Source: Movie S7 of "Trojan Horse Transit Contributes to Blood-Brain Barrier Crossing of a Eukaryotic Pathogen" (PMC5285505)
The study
The authors use in vitro models of the human blood-brain barrier to study how the fungal pathogen Cryptococcus neoformans gets across it, either as free yeast or inside human phagocytes.

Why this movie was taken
It is one of a set of live recordings of phagocytes carrying internalized fungi, added on top of a monolayer of human brain endothelial cells (hCMEC/D3) grown on a soft collagen-coated polyacrylamide gel. The caption calls the phagocyte a loaded macrophage; the text describes both primary human monocytes and THP-1 cells, so the exact type is unsure. Four panels show the same field: top left, red (fungi, most likely expressing mCherry); top right, green (phagocytes, most likely labelled with the dye DFFDA); bottom left, DIC; bottom right, merge. The endothelial cells carry no stated fluorescent label. Coloured arrows were added by the authors. The printed clock runs from 00:00 to 07:58, read as hours:minutes; the methods state one image per minute, but the frame count suggests about 2 min per frame. No scale bar is visible.

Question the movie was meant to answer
How do the loaded phagocyte and the fungi it carries behave on the endothelial layer over time?

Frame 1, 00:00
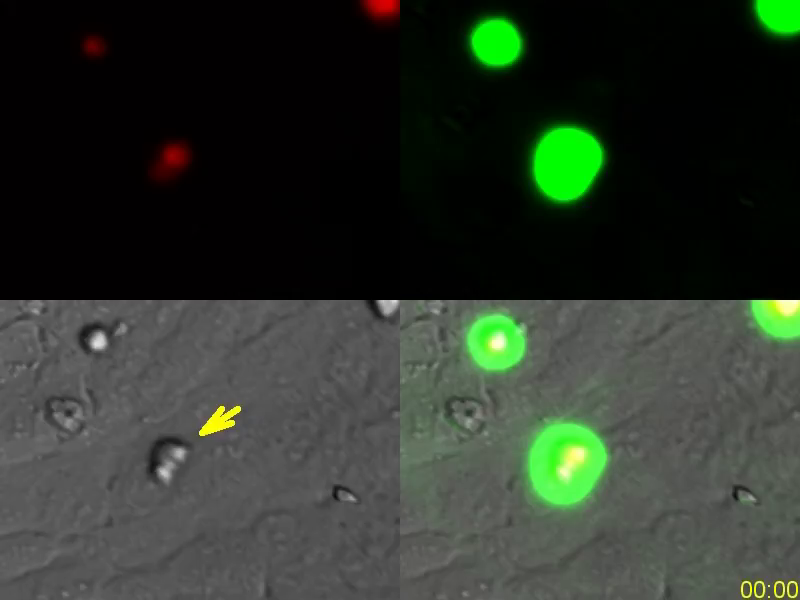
A human brain endothelial monolayer forms the barrier here, with phagocytes carrying live *Cryptococcus neoformans* resting on it. In the brain, such endothelium is sealed by tight junctions, and leukocytes cross it by adhering through integrins, flattening, crawling, and then passing between or through the cells. *Cryptococcus* can survive and bud inside the phagosome, so a migrating phagocyte might carry it across as a "Trojan horse." From other work, yeast can also leave a living host by non-lytic expulsion (vomocytosis), pass directly to another cell, or escape by lysis. The recording tests which of these fates follows over about eight hours.

At the start, the phagocytes are loaded but have not visibly begun to migrate. Three dye-labelled cells are in view, one cut off by the field edge, and each has fungal signal within its outline. The arrowed cell holds a brighter and a dimmer fungal body, probably two yeasts or a mother with a bud. It is compact and rounded, without a clear leading edge, as expected before firm adhesion and spreading; saturated dye glare makes it look larger than in DIC. The endothelial cells beneath lie flat and elongated, with faint borders and no obvious gap, though DIC cannot show whether their junctions are sealed.

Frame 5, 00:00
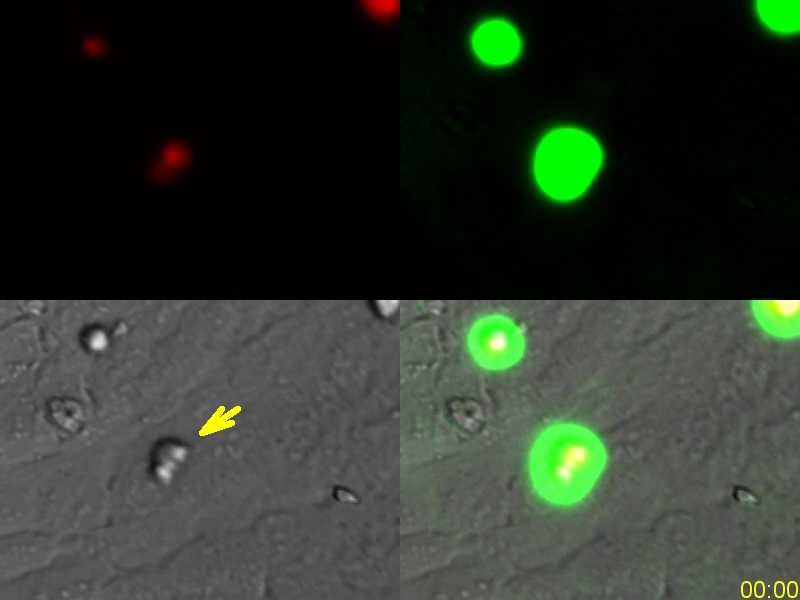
The system has not visibly changed, and the clock still reads 00:00, so this is most likely the opening image held on screen to show the arrow rather than a new time point. The arrowed phagocyte keeps the same rounded outline and holds its two fungal bodies in the same place. Its loaded neighbours and the endothelial cells beneath them are also unchanged.

Because little or no biological time has passed, this stillness does not show that the phagocyte is firmly attached, arrested or unable to crawl, nor that the fungi are dormant. Live phagocytes usually ruffle or shift slightly within minutes, so a real test of adhesion, migration or fungal escape must wait until the clock advances.

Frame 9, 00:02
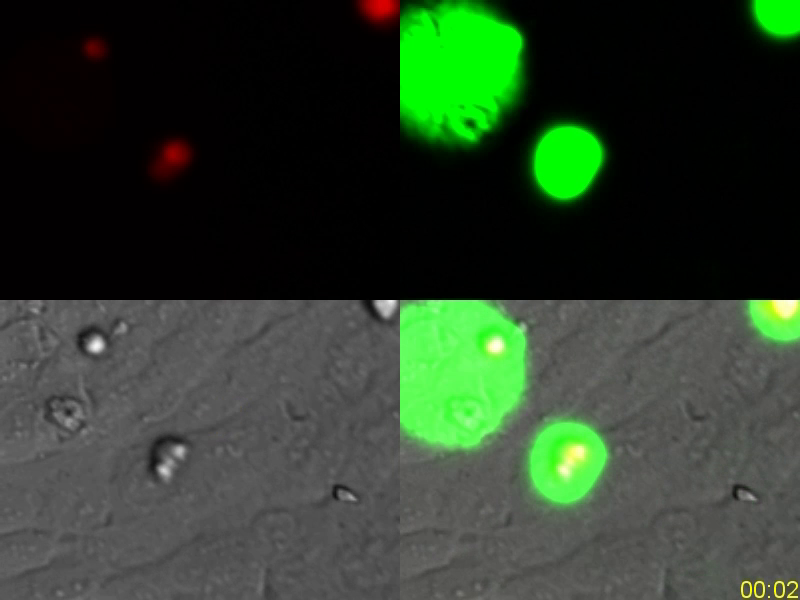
A further dye-labelled phagocyte has probably drifted in the medium over the monolayer, rather than a cell on the endothelium suddenly spreading. A very broad DFFDA disc now covers the smaller loaded phagocyte and nearby endothelium, yet DIC shows no new cell body or membrane edge there. The disc's ragged streaks follow structures on the monolayer, as expected if light from an out-of-focus cell passes through them. Lysis of the smaller phagocyte with dye release is less likely: the disc is not centred on it, its rounded body persists, and free dye should disperse without such a definite edge. This suggests that not all the added phagocytes have settled and adhered.

The arrowed phagocyte stays compact and in place, with both fungal bodies retained. It shows no polarised front or visible fungal expulsion over these two minutes, too short to judge whether it is firmly attached.

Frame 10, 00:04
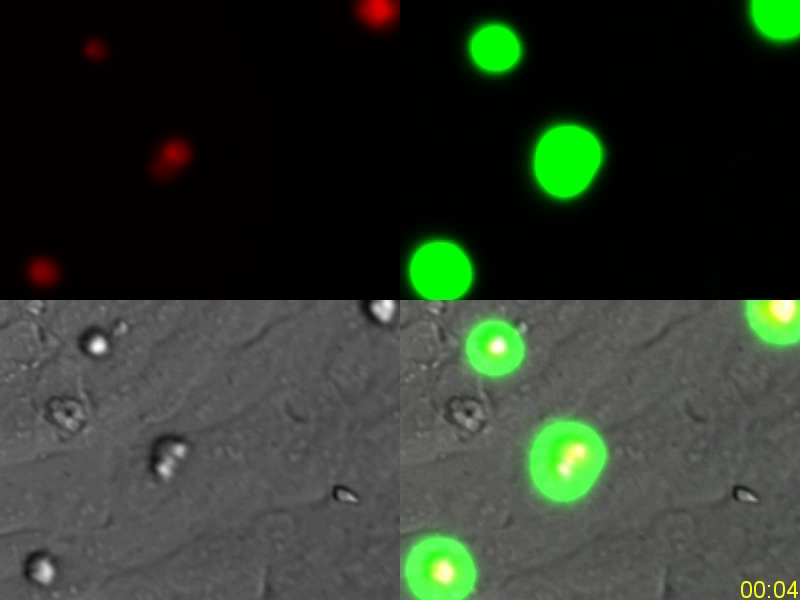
A loaded phagocyte has probably just settled out of the medium onto the endothelium. A compact cell with DFFDA signal and one fungal body now sits near the lower-left edge of the field, in focus in DIC, where only bare monolayer was visible two minutes ago. The broad out-of-focus disc has vanished over the same interval, so this may be the same cell, though a second floating cell cannot be excluded. It arrived across several cell widths of endothelium, faster than leukocytes usually crawl, and is still round, which fits passive sinking and drift rather than migration.

The smaller phagocyte that lay under the disc is intact in its original place, still keeping its dye and its fungus, which argues further against lysis. The arrowed cell also holds position with both fungal bodies. Staying put while another cell is carried in hints at some attachment, but none of these cells has flattened or polarised, so firm integrin-based adhesion remains unproven.

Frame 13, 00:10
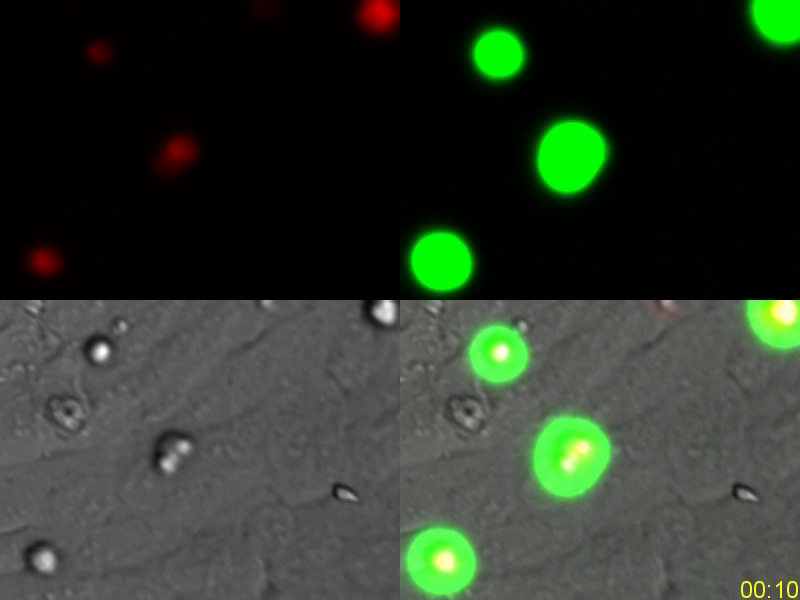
The newly arrived phagocyte is losing its mobility on the endothelium, as expected when a sunken cell makes its first contacts. It shifts by about a third of its body width, mostly in the first two minutes, then nearly stops, still round and holding its fungus. The arrowed cell and the smaller phagocyte also creep by a small fraction of a body width while neighbouring endothelial landmarks stay put. The cells move in different directions, so stage drift cannot explain all of it; loose tethering or weak early motility could. None has flattened or formed a front, so this is not yet clear crawling.

A faint mCherry-positive body enters at the upper field edge by 00:08, and a small bright body shows there in DIC by 00:10, with no matching DFFDA signal. It is probably a free yeast, though an unlabelled host cell could carry it. The phagocytes in view keep their fungal signals, so nothing suggests that one of them expelled it.

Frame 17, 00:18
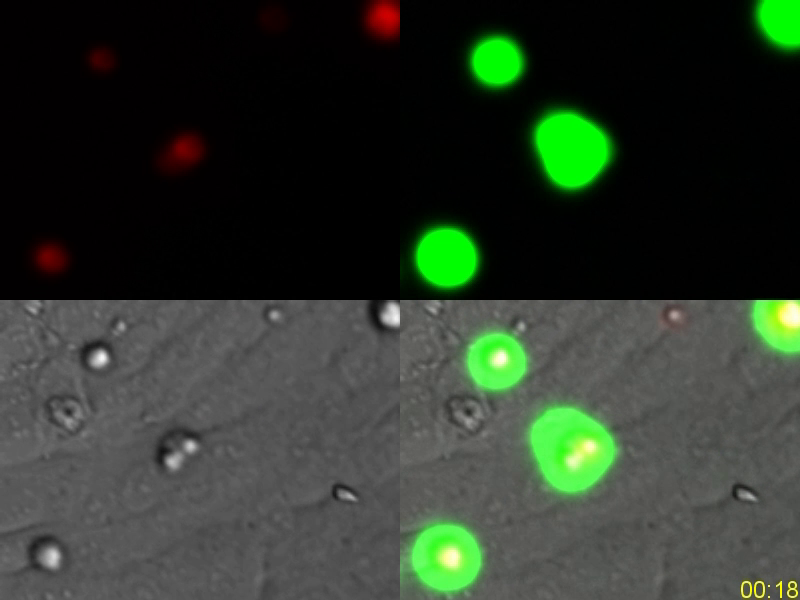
The arrowed phagocyte has begun to change shape actively, the first sign that it is more than a passive sphere resting on the endothelium. Its DFFDA-filled outline becomes slightly angular on one flank over several minutes. Then, between 00:16 and 00:18, a broad, blunt bulge pushes out on the side away from its brighter fungus. The likely cause is local actin assembly or a pressure-driven bleb; saturated dye hides fine ruffles and cannot separate the two. The cell body and both fungi shift only slightly, and not toward the bulge, so this looks like probing rather than directed crawling.

The other loaded phagocytes stay round, keep their fungi and creep in different directions, so loading alone has not triggered spreading.

The mCherry-positive body at the upper edge is now fully in view as a small sphere with no dye or visible host cell around it, strengthening its reading as a free yeast. *Cryptococcus* yeast are non-motile, so its slow shift is probably passive drift.

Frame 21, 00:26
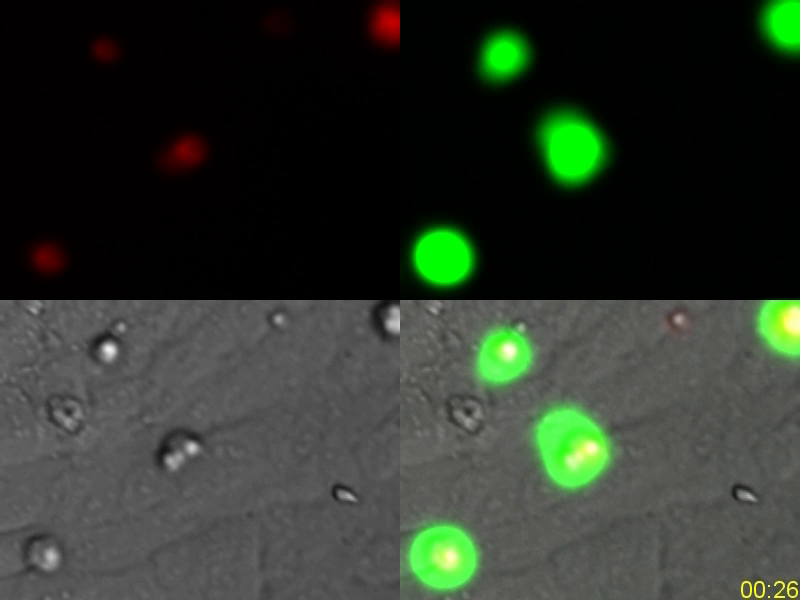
The arrowed phagocyte appears to be keeping its protrusion rather than withdrawing it at once. As its DFFDA signal falls below saturation, mainly from 00:22, a bright core separates from a dimmer lobe on the side where the bulge formed. The core overlies the compact body and both fungi. The lobe probably holds less dye because it is thinner or lies out of focus. A small bleb usually retracts within a minute or two, so this persistence favours a spreading, actin-supported protrusion, though DIC shows no clear lamella. The body has not followed it.

The smaller phagocyte creeps about a third of its body width, carrying its fungus, and by 00:24 a dim lobe lies on its trailing side. This suggests early polarity, perhaps a rear, but weak tethering remains possible.

The shrinking saturated area does not mean cell shrinkage: DIC bodies keep their size. Bleaching or gradual dye loss probably contributes, while the intact bodies and retained fungi argue against lysis.

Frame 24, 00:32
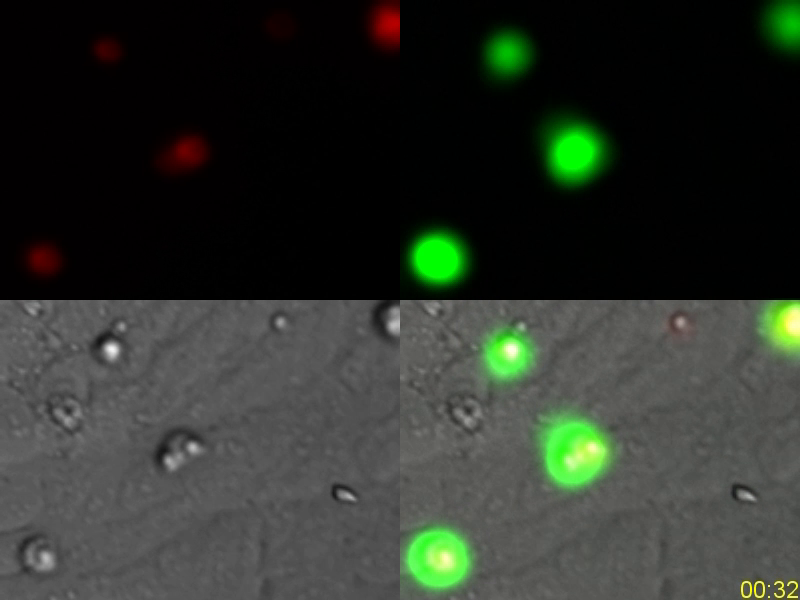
The phagocytes remain loaded and loosely motile on the endothelium, with little visible progress toward spreading or crossing. The lower-left cell creeps outward by a small fraction of its body width and carries its fungus along, while the smaller phagocyte edges the other way. Both stay round, so weak tethering or slow, undirected motility still fits better than directed crawling.

DFFDA falls in every labelled cell at once while the fungal mCherry stays nearly steady and the DIC bodies keep their size. A shared cause such as bleaching is likelier than injury to any one phagocyte.

The arrowed cell keeps both fungi in place. Its side lobe fades with the rest of the dye, leaving a faint, ragged fringe, and DIC still shows no lamella. The lobe may be thinning or withdrawing, or simply bleaching, so the earlier case for a sustained, actin-supported protrusion is now weaker. The smaller cell's trailing lobe is also no longer distinct, which weakens the suggestion of early polarity there.

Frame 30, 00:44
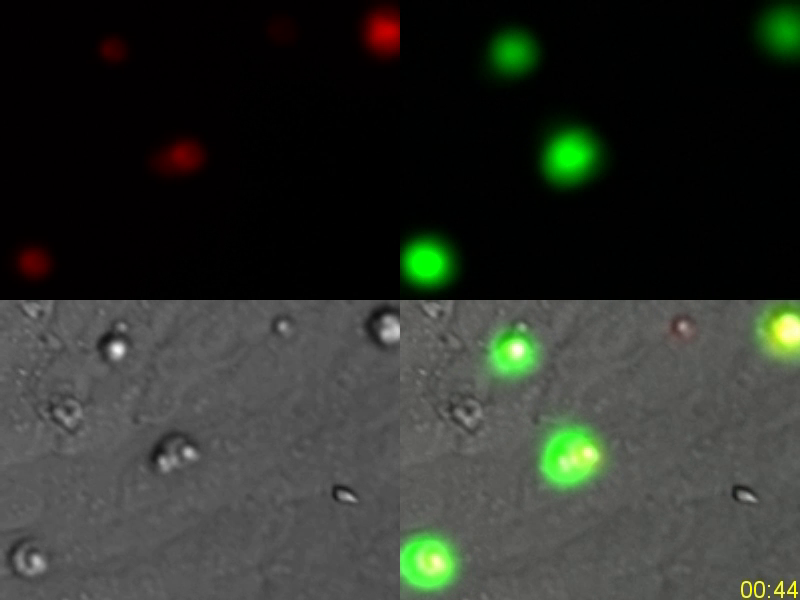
The phagocytes are still creeping over the endothelium without spreading. Much of this movement could be passive, because the probable free yeast near the upper edge, which cannot crawl, shifts about as far as the arrowed phagocyte. The loaded cell beside the yeast moves the same way, so gentle flow or slow movement of the endothelial surface could be carrying both.

The lower-left phagocyte moves furthest, about a third of its body width. It keeps the outward direction it had before and takes its fungus with it, while the smaller cell again edges the opposite way. That persistence hints at some self-driven motility, but both cells stay round with no visible front.

The arrowed phagocyte keeps both fungi, and its side lobe is now barely distinct from the fading dye halo. With no lamella in DIC, it has probably withdrawn or bleached from view, which further weakens the case for sustained spreading. No phagocyte visibly releases its fungus or enters the monolayer.

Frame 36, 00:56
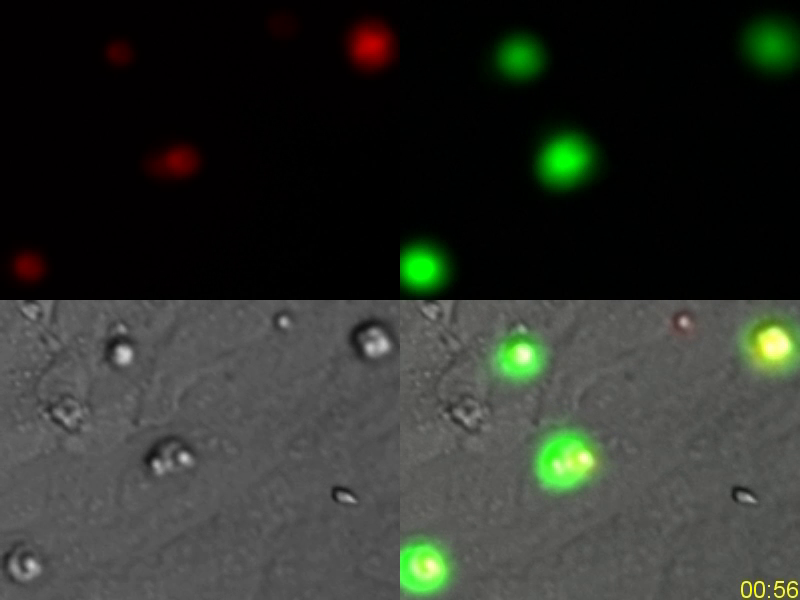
The heavily loaded phagocyte at the upper-right edge is now the most mobile, creeping inward over the endothelium by about half a body width at a fairly steady pace. Its strong mCherry signal travels with it, and DIC now shows several bright bodies packed inside a round outline, probably multiple yeasts, so a large fungal load does not stop a host cell from moving.

Shared flow now explains less of this motion than it seemed to at 00:44. The probable free yeast shifts slightly toward the upper edge, while the loaded cells on either side move away from that edge, and fixed landmarks on the monolayer hold still. The smaller and lower-left phagocytes also keep their earlier, opposite headings. Weak self-driven motility is therefore likelier, though local movements of the endothelial surface could still push cells differently.

The arrowed cell barely shifts and retains both fungi. Faint endothelial edges sharpen between the upper cells, from ruffling or a small focus change, but no gap opens and no phagocyte flattens into the layer.

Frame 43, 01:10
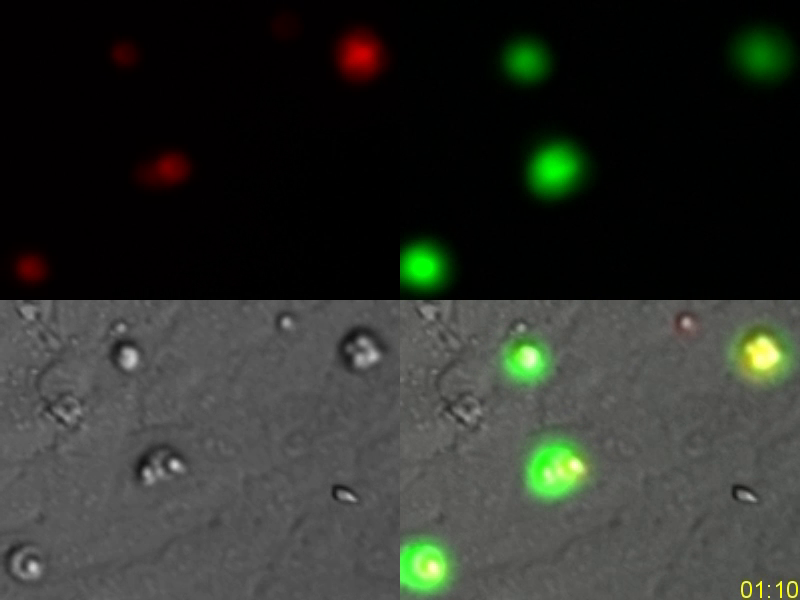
The arrowed phagocyte has started to move as a whole cell, shifting about a third of its body width at a slow, steady pace and carrying both fungi with it. It leads with the side away from its brighter fungus, roughly where the early bulge formed, which hints at a lasting polarity. Weak actin-driven crawling is plausible, but DIC still shows no lamella or flattening.

The heavily loaded phagocyte moves about as far in nearly the same direction, so a shared local push remains possible. Uniform flow or stage drift does not fit: the smaller phagocyte creeps on a different heading, and the free yeast and monolayer landmarks barely move. The lower-left cell nearly stalls, ending its outward run, so its persistence was limited.

As the smaller phagocyte moves off, it uncovers more of a tiny adjacent body that lacks clear mCherry signal. The cell keeps its own fungus, so this is probably debris or an endothelial structure rather than an expelled yeast.

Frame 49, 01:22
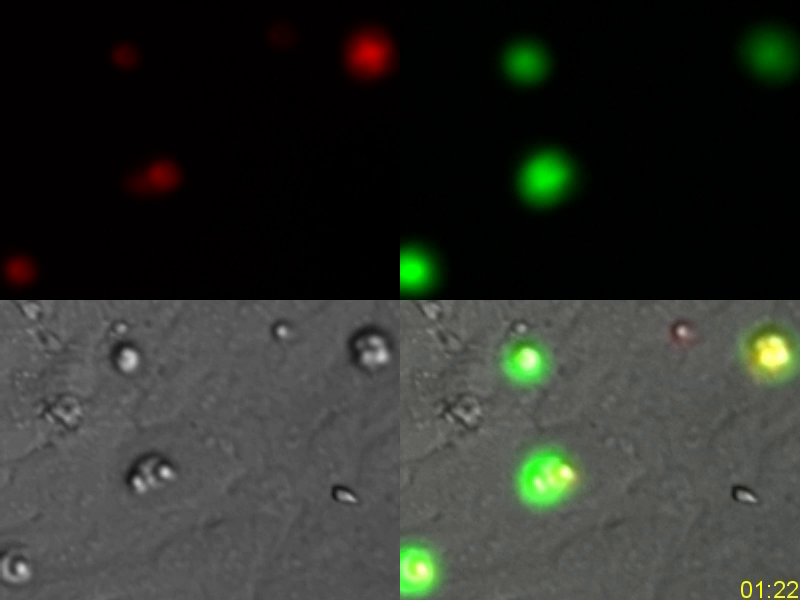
The arrowed phagocyte keeps travelling over the endothelium on the heading it began before 01:10, shifting by about another quarter of its body width with both fungi aboard and the same side leading. Meanwhile the heavily loaded cell reverses, drifting back toward the field edge, so the shared local push considered at 01:10 is now less likely. The lower-left phagocyte resumes its outward run, mostly after 01:16, carrying its fungus about a third of a body width, while the smaller phagocyte nearly stops. Such start, stop and reversal behaviour suits weak, intermittent motility better than uniform flow.

One observation urges caution: the probable free yeast, which cannot crawl, moves roughly as far as the arrowed cell and in a broadly similar direction. Local currents or motion of the endothelial surface could therefore still contribute, even though fixed landmarks stay put. All the phagocytes remain rounded and loaded, with no clear front, fungal release or entry into the monolayer.

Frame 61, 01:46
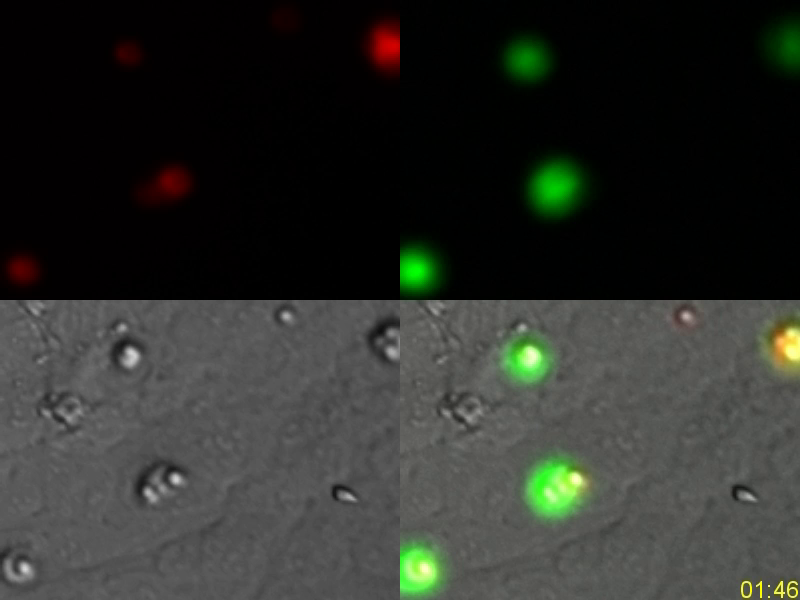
Free *Cryptococcus* is moving through the medium above the endothelium. An mCherry-positive yeast with no DFFDA appears beside the arrowed phagocyte at 01:34 and is gone by 01:38; one appears near the opposite field edge at 01:42 and is gone by 01:46. These could be one yeast or two. Expulsion is unlikely, since the arrowed cell keeps both its fungi throughout, so the yeast was probably carried past by currents without being taken up.

The arrowed phagocyte shifts by about a quarter of its body width, mostly late on, but no longer leads with the side opposite its brighter fungus. This turn weakens the lasting polarity suggested at 01:10. The heavily loaded cell slides partly out of view, and the smaller and lower-left cells move slightly in a partly shared direction, so gentle flow regains weight, although adherent landmarks stay put. The phagocytes stay round and loaded, and the monolayer shows no entry or obvious gap.

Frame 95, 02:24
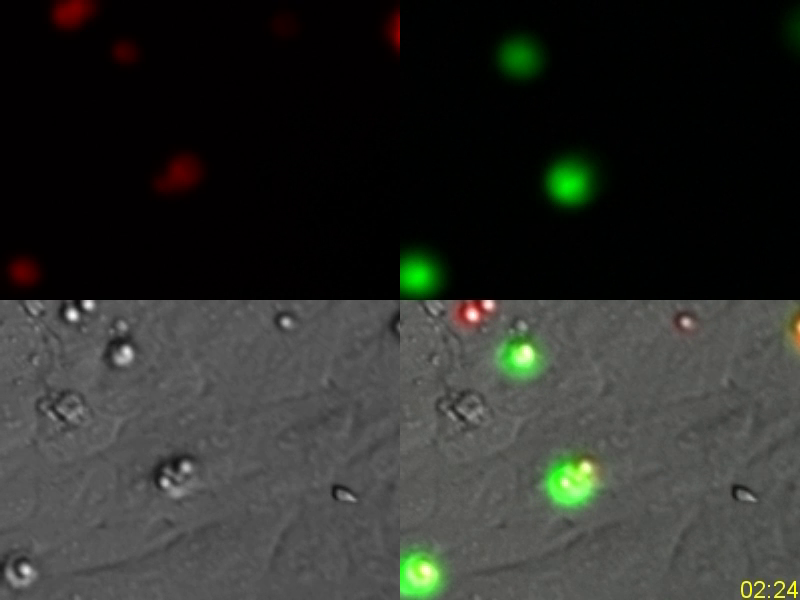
The arrowed phagocyte compacts abruptly, probably as it starts to enter the endothelial layer. From about 02:10 to 02:24 its DFFDA footprint shrinks by more than a quarter while the dye peak rises by about a fifth, and its elongated DIC body becomes compact. The other loaded phagocytes show no such step and the monolayer barely sharpens, so a field-wide focus change cannot explain it. In this study's captioned crossings, similar triple arrows mark membrane activity before transmigration, and a like dye compaction follows; the authors' arrows here come at 02:00. Their group reports loaded phagocytes crossing through transendothelial pores [PMC5730104]. No pore or lamella is visible here, so plain contraction remains possible. The host shifts by over a third of its width, and its two fungi turn and draw closer together.

Just before this, a free *Cryptococcus* reaches the phagocyte but is not taken up. The yeast, mCherry-positive without DFFDA, comes about two host widths in two minutes, lies against the host from 02:02 to 02:06, is off it by 02:08 and rests beside the lower-left phagocyte by 02:10. That speed fits currents. The capsule or too brief a contact may explain the failed engulfment.

